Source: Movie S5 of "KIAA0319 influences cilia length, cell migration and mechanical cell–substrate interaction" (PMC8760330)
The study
The authors made a CRISPR-Cas9n KIAA0319 knockout in RPE1 human retinal pigment epithelial cells and compared it with wild type for cilia, migration and the forces cells apply to their substrate.

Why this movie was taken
It gives further examples of unmodified, wild-type RPE1 cells in the fine-scale force analysis. Cells sit on an ERISM micro-cavity, a very soft elastomer (about 6 kPa) between two flexible gold mirrors, whose local deformation is read optically; there is no fluorescent marker. Three rows, one cell of interest each. Left: phase contrast, a single still image. Middle: substrate displacement (colour scale -600 to 600, unit not printed; purple to black is downward, yellow to white upward). Right: the same map Fourier-filtered to remove broad deformation and keep fine detail (scale -30 to 10; red is upward pulling, green to blue downward pushing). One map every 2 min for 50 min; clock printed. Scale bars 20 µm.

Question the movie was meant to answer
Where, and how steadily over time, do wild-type cells push and pull on the substrate at fine scale?

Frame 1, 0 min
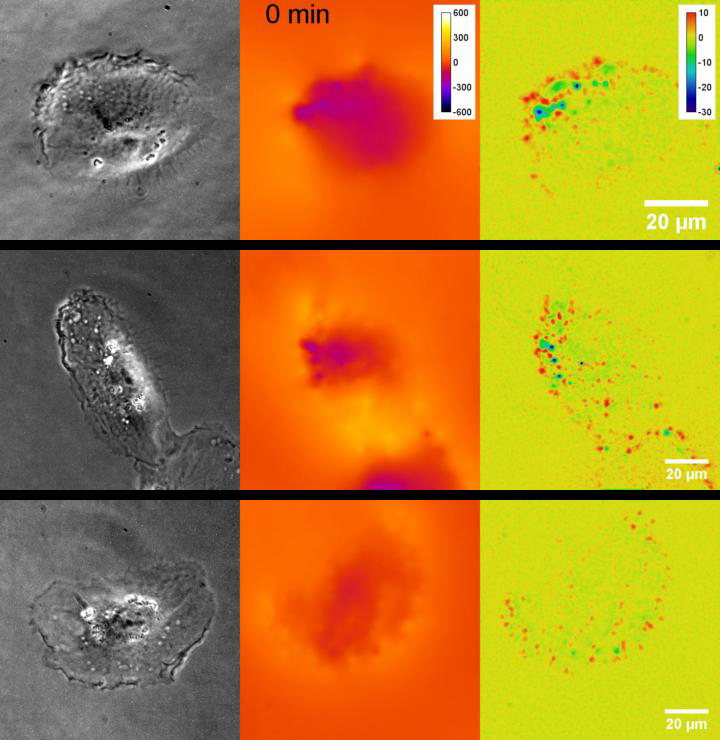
These are wild-type RPE1 epithelial cells, spread on a soft substrate and able to load it in two known ways. Integrin adhesions tensioned by myosin II tend to lift the elastomer at their outer end and press it down just inside, while the tensed body presses more broadly. Podosome-like actin protrusions instead push down at an actin core while surrounding integrins pull up (known in fibroblasts, PMC6800454). The movie's legend ascribes the local vertical forces of the upper two cells to actin-rich protrusions. The maps read vertical displacement and label no protein.

All three cells are already adhered and loaded. The first cell indents the substrate beneath its body, most deeply toward one ruffled margin, where upward-pulling spots border strong downward pits just inside. The elongated second cell, touching a neighbour that makes its own indentation, likewise concentrates its pushing sites behind one edge. The third, broadly spread cell presses more shallowly and pulls through small spots scattered around its periphery, with only weak pushing. The first two cells are therefore mechanically polarised, probably with the strong side as their front, though one time point cannot show direction.

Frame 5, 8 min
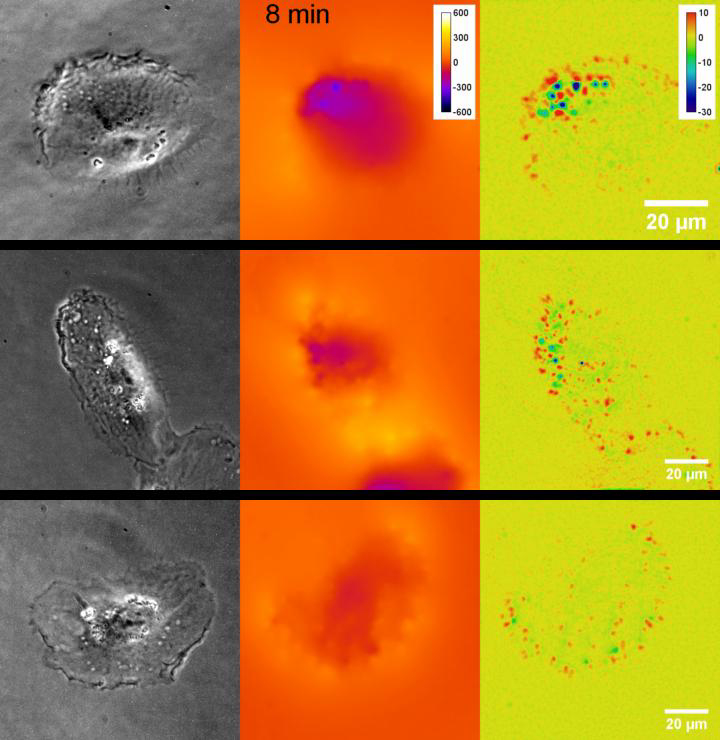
The first cell redistributes its load within minutes rather than simply holding it. Its large pushing site at one end of the ruffled margin fades by 4 min. A tight cluster of downward pits interleaved with upward pulls then builds just behind the same margin by 6 to 8 min, and the broad indentation deepens there. One pit lasts throughout and strengthens, so some sites stay while their neighbours turn over. Probably actin-rich protrusions are assembling and collapsing beside one that endures, although adhesions gaining and losing myosin II tension could look similar, and neither is labelled.

The second cell keeps its band of paired sites behind the same edge, with its largest pit weakening. The isolated dark point inside never moves or changes, so it is probably a substrate defect. The third cell's peripheral pulls largely persist, with only weak pushing, but the outermost few at one lobe are already thinning. Polarity thus outlasts individual force sites in the first two cells, though direction of travel remains unproven.

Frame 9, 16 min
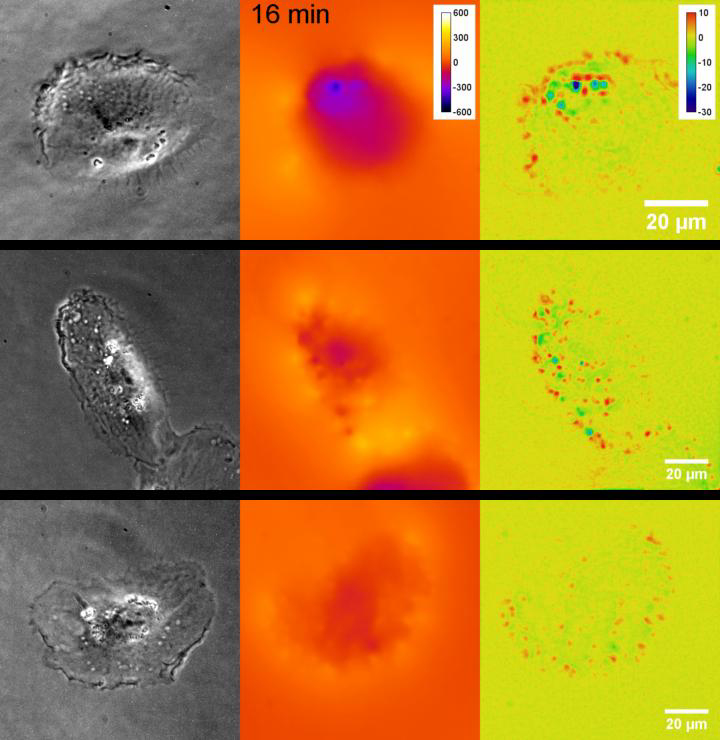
The first cell increases its overall load while relying on fewer fine force sites. Its broad indentation eases at 10 min and then deepens to 16 min, drawing in slightly from the outer corner of the margin. Meanwhile the crowded pits there weaken by 10 min, partly recover at 12 to 14 min and thin again by 16 min. A short row of pits just behind the ruffled edge holds its place throughout, so some pushing sites last well over ten minutes. Ahead of that row, the outermost rim of weak pulls moves outward by about 2 to 3 µm, probably as the lamellipodium extends and makes new contacts. Whole-body compression, local pushing and edge advance therefore need not rise together.

The second cell loses some of its deep indentation and spreads its pushing along the same edge, adding new paired sites toward its neighbour from 12 min. Its isolated interior point stays put; its fading at 12 min does not report force, because a similar speck outside the first cell also fades.

The third cell relaxes: its indentation shallows and several weak pits and pulls fade. The outermost pull at one lobe is almost gone by 16 min, while most of the periphery keeps its pattern.

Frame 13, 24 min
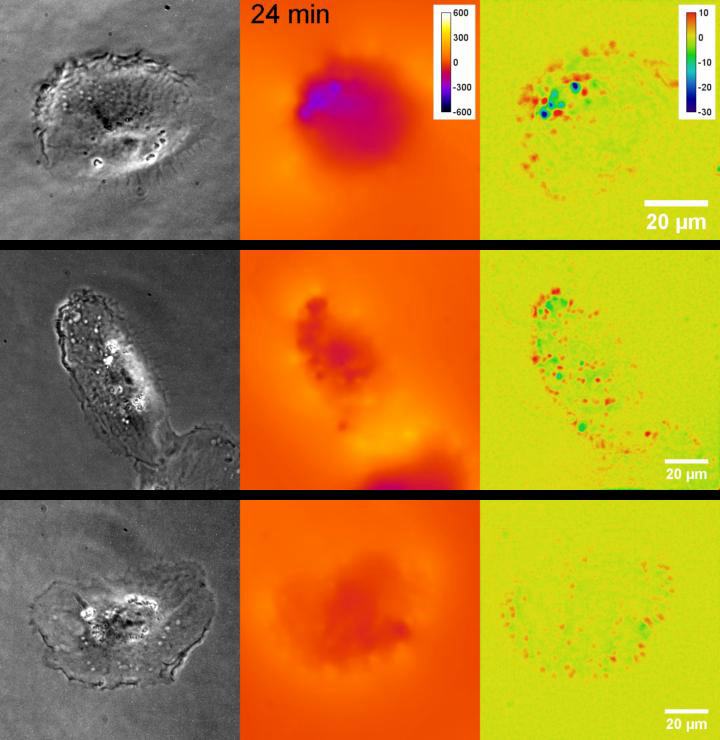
The first cell transfers its load along the ruffled margin. Its row of pits dwindles to one strong survivor. Between 22 and 24 min, a tight cluster of pits and neighbouring pulls builds abruptly at the outer corner, and the deep indentation extends toward it, reversing the earlier drawing-in. A new group of actin-rich protrusions probably assembles there, although renewed myosin II pull on existing contacts would look the same. The rim of weak pulls along the margin continues outward.

The second cell first loses its stronger pushing near its neighbour, where one site is evident again by 24 min. It then begins to load its free end, where pulls rim a new arc of pushing and the indentation extends underneath, possibly during a local protrusion-and-contraction cycle.

The third cell changes shape mechanically. Its pulls leave one lobe, so that by 22 min the outermost lie roughly 20 µm further inward than at the start. Over the same minutes, pulls along the margin facing away from that lobe move outward by about 6 to 7 µm, and the indentation shifts the same way and deepens locally at one side. The lobe is probably retracting as a rear while the opposite margin spreads, although the still phase image cannot confirm it.

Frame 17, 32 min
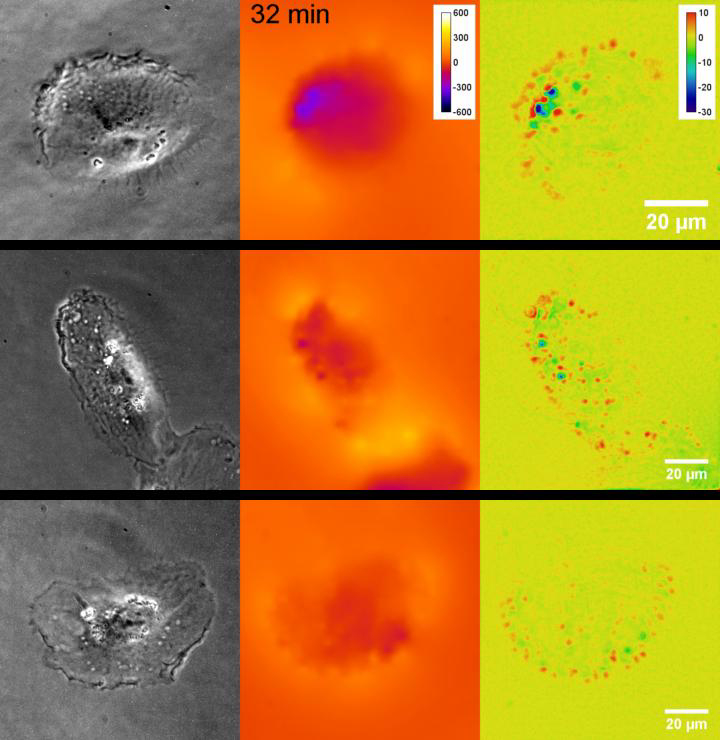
The first cell completes its handover of load to the outer corner of the ruffled margin. The last strong pit of the old row weakens from 26 min after holding its place since the start. The corner cluster persists but reorganises, with its main pits edging outward beside strong pulls and the deep indentation following. The rim of weaker pulls ahead of the cluster also moves outward by about 2 µm, so pushing sites and edge contacts advance together. The cell probably renews actin-rich protrusions within a lasting force zone, although shifting myosin II tension among existing adhesions could contribute.

The second cell briefly sustains loading at its free end, then loses about half of it by 32 min. Further along the same edge, one pit builds from 26 min, peaks near 30 min and eases slightly as a neighbouring pit strengthens. The site near the adjoining cell weakens again.

The third cell partly reloads, adding two pits among the pulls on one side, where its indentation deepens. Its peripheral pulls otherwise hold position, so the withdrawal from its lobe has largely stopped.

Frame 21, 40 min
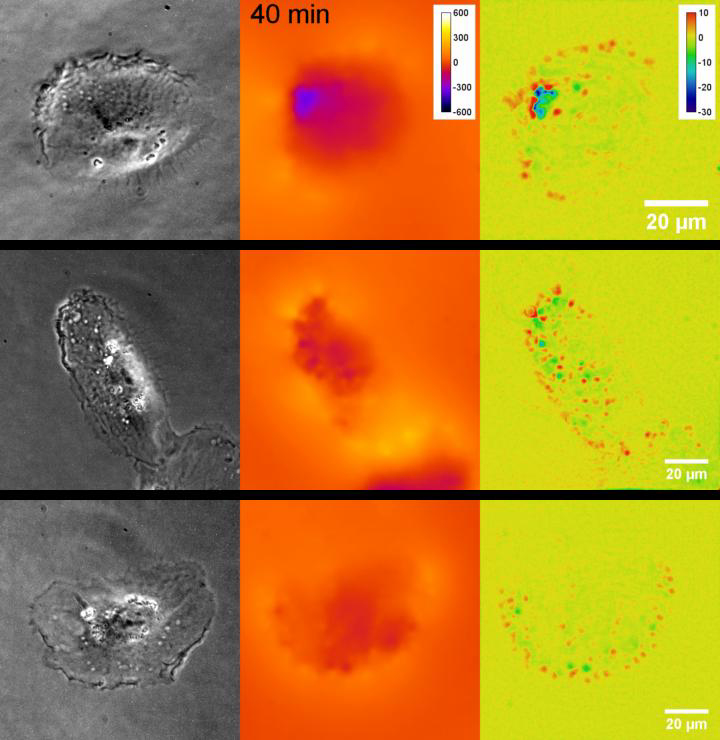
The first cell consolidates its pushing at the outer corner of the ruffled margin. Separate pits join into one continuous patch by 38 to 40 min, faced along its outer side by a nearly unbroken band of upward pull, while the deepest indentation stays beneath it. Neighbouring protrusions probably now act as one actin-rich cluster counterbalanced by adhesions at its outer rim, although crowded sites could blur together at this resolution. Diffuse pulls just outside the patch may mark new contacts.

The second cell instead spreads its load. Its two strong mid-edge pits weaken by 34 min but keep their places, while weaker pits multiply along the edge. The free end unloads further by 36 to 38 min and regains pits and pulls by 40 min. The adjoining cell's indentation also recedes.

The third cell loses its two recent pits on one side by 36 to 38 min, then builds others along the margin facing away from its lost lobe and on the opposite side. Its peripheral pulls largely hold, so the pulling margin outlasts the pushing sites beside it.

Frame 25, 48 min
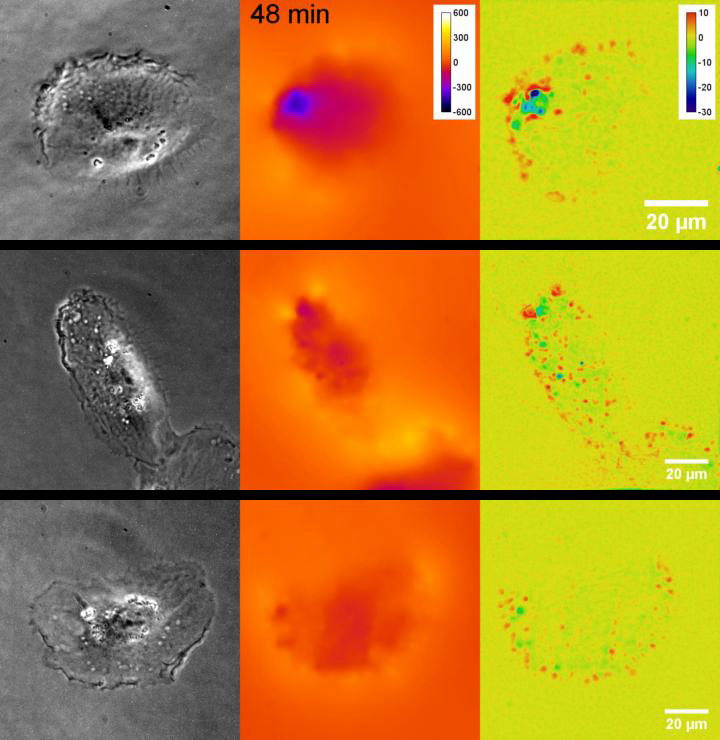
The first cell now shifts its force zone outward at the corner of the ruffled margin. The fused patch still pushes strongly at 42 min, loses about a quarter of its fine push as it separates into distinct pits by 44 min, then rebuilds. By 48 min a broader patch occupies ground where the cell had been pulling upward, with the deepest indentation of the recording moved outward beneath it, and a new pit lies further along the margin. The formerly diffuse outer pulls are now strong and lie about 2 µm or more further out, which supports newly loaded contacts ahead of the patch. Probably protrusions and adhesions form ahead while inner ones unload, although actomyosin could be reloading existing contacts.

The second cell gathers weak pushing at its free end into one strong site between persistent pulls, deepening the indentation there by 48 min, while its end near the neighbour unloads. Its isolated interior point sharpens suddenly at 44 min, when all three maps and a similar speck outside the first cell sharpen too, so it reports no force.

The third cell eases pushing along the margin facing away from its lost lobe but keeps one lateral pit, while most peripheral pulls endure.

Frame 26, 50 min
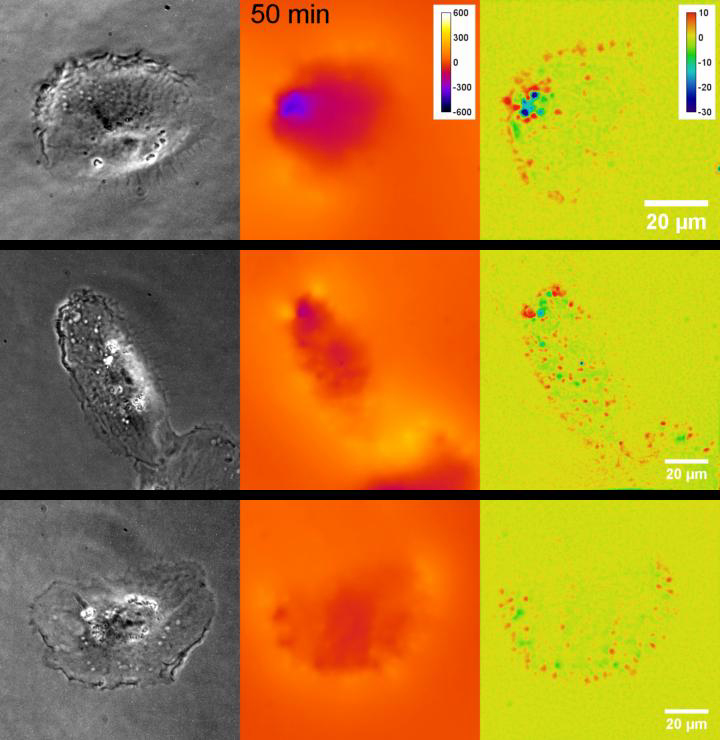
The first cell breaks up its newest pushing patch within two minutes, while keeping the force zone at the outer corner. One strong pit survives, a second appears on the opposite side with smaller ones around them, and the surrounding pulls split into spots. The indentation beneath becomes slightly shallower as its deepest part moves further outward. Rapid turnover of actin-rich protrusions is probable, though redistributed myosin II tension among adhesions remains possible.

The second cell stays loaded at its free end, where pits and pulls now extend around the tip, while its long-lived pit behind the edge weakens. The third cell's lateral pit fades, yet its peripheral pulls hold.

Over 50 min, then, these wild-type cells keep pushing and pulling mostly near their margins. Individual sites come and go within minutes to tens of minutes, whereas force zones last longer and relocate. In the first cell the rim of pulls along the ruffled margin and corner has moved outward by about 5 to 7 µm and the whole indentation has followed, so the strong side is very probably its leading side.

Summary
RPE1 cells can load a soft substrate through myosin II-tensioned adhesions and through podosome-like actin protrusions. The movie's legend ascribes the first two cells' local vertical forces to actin-rich protrusions. Pulls lie outside nearly all their pits, but the maps label no molecule.

At 0 min the first cell pushed hardest behind its ruffled margin, at the outer corner and in a row further along. By 16 min the row dominated. At 22–24 min pushing rebuilt at the corner, fused into one patch by 38–40 min, then moved outward and split by 50 min. The margin's rim of pulls advanced with it. The elongated second cell pushed mainly at mid-edge, loaded its free end partly at 24–28 min and mainly there by 48–50 min. The broadly spread third cell pressed shallowly inside an arc of small pulls. It abandoned one lobe by 22–28 min while the opposite margin moved outward. These cells probably renew individual contacts within longer-lived force zones.

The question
These cells pull upward through small spots near their margins and push down in pits mostly just inside them. Pushing is strong and one-sided in the first two cells and weak in the third (0, 16 and 50 min). In every cell, about half of the pulls are still in place after 8 min and a fifth to a third after 24 min. Strong pits in the first two cells are nearly as persistent at 8 min, and one holds for about 26 min, whereas the third cell's weak pits rarely last 8 min. Zones last tens of minutes and still relocate (16, 32, 40 and 50 min).

The movie answers partly: location is clear, steadiness less so. In a companion wild-type movie taken every 5 s, the main pits keep their places for 12 min while the depth of most fluctuates within a minute or two, so 2 min sampling misses such changes. Three cells are few, and without later phase images contact turnover cannot be fully separated from edge movement. The filter also removes broad pushing, and displacement is not force itself.

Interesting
First, the first cell's whole indentation shifts about 11 µm toward its loaded corner between 16 and 50 min, while the rim of pulls there advances about 5 µm. The strong zone very probably leads migration. Confidence is fairly high for advance, lower for the zone causing it. Simultaneous phase and ERISM imaging would test this.

Second, the third cell's pulls withdraw roughly 20 µm from one lobe while the opposite margin's pulls move out about 7 µm and the indentation follows (0, 16 and 24 min). A cell that pushes only weakly may thus gain a front and a rear. Confidence is moderate. Paxillin and membrane markers with ERISM would distinguish retraction from lost tension.

Third, the first cell's old row stays put and fades while a cluster appears at the corner and moves outward. Fibroblast podosome clusters likewise grow by new formation and tend to move outward (PMC6800454), so protrusions may be made anew at the advancing side. Confidence is low to moderate. Live actin, cortactin and vinculin imaging with ERISM, comparing Arp2/3 with myosin II inhibition, would test this.

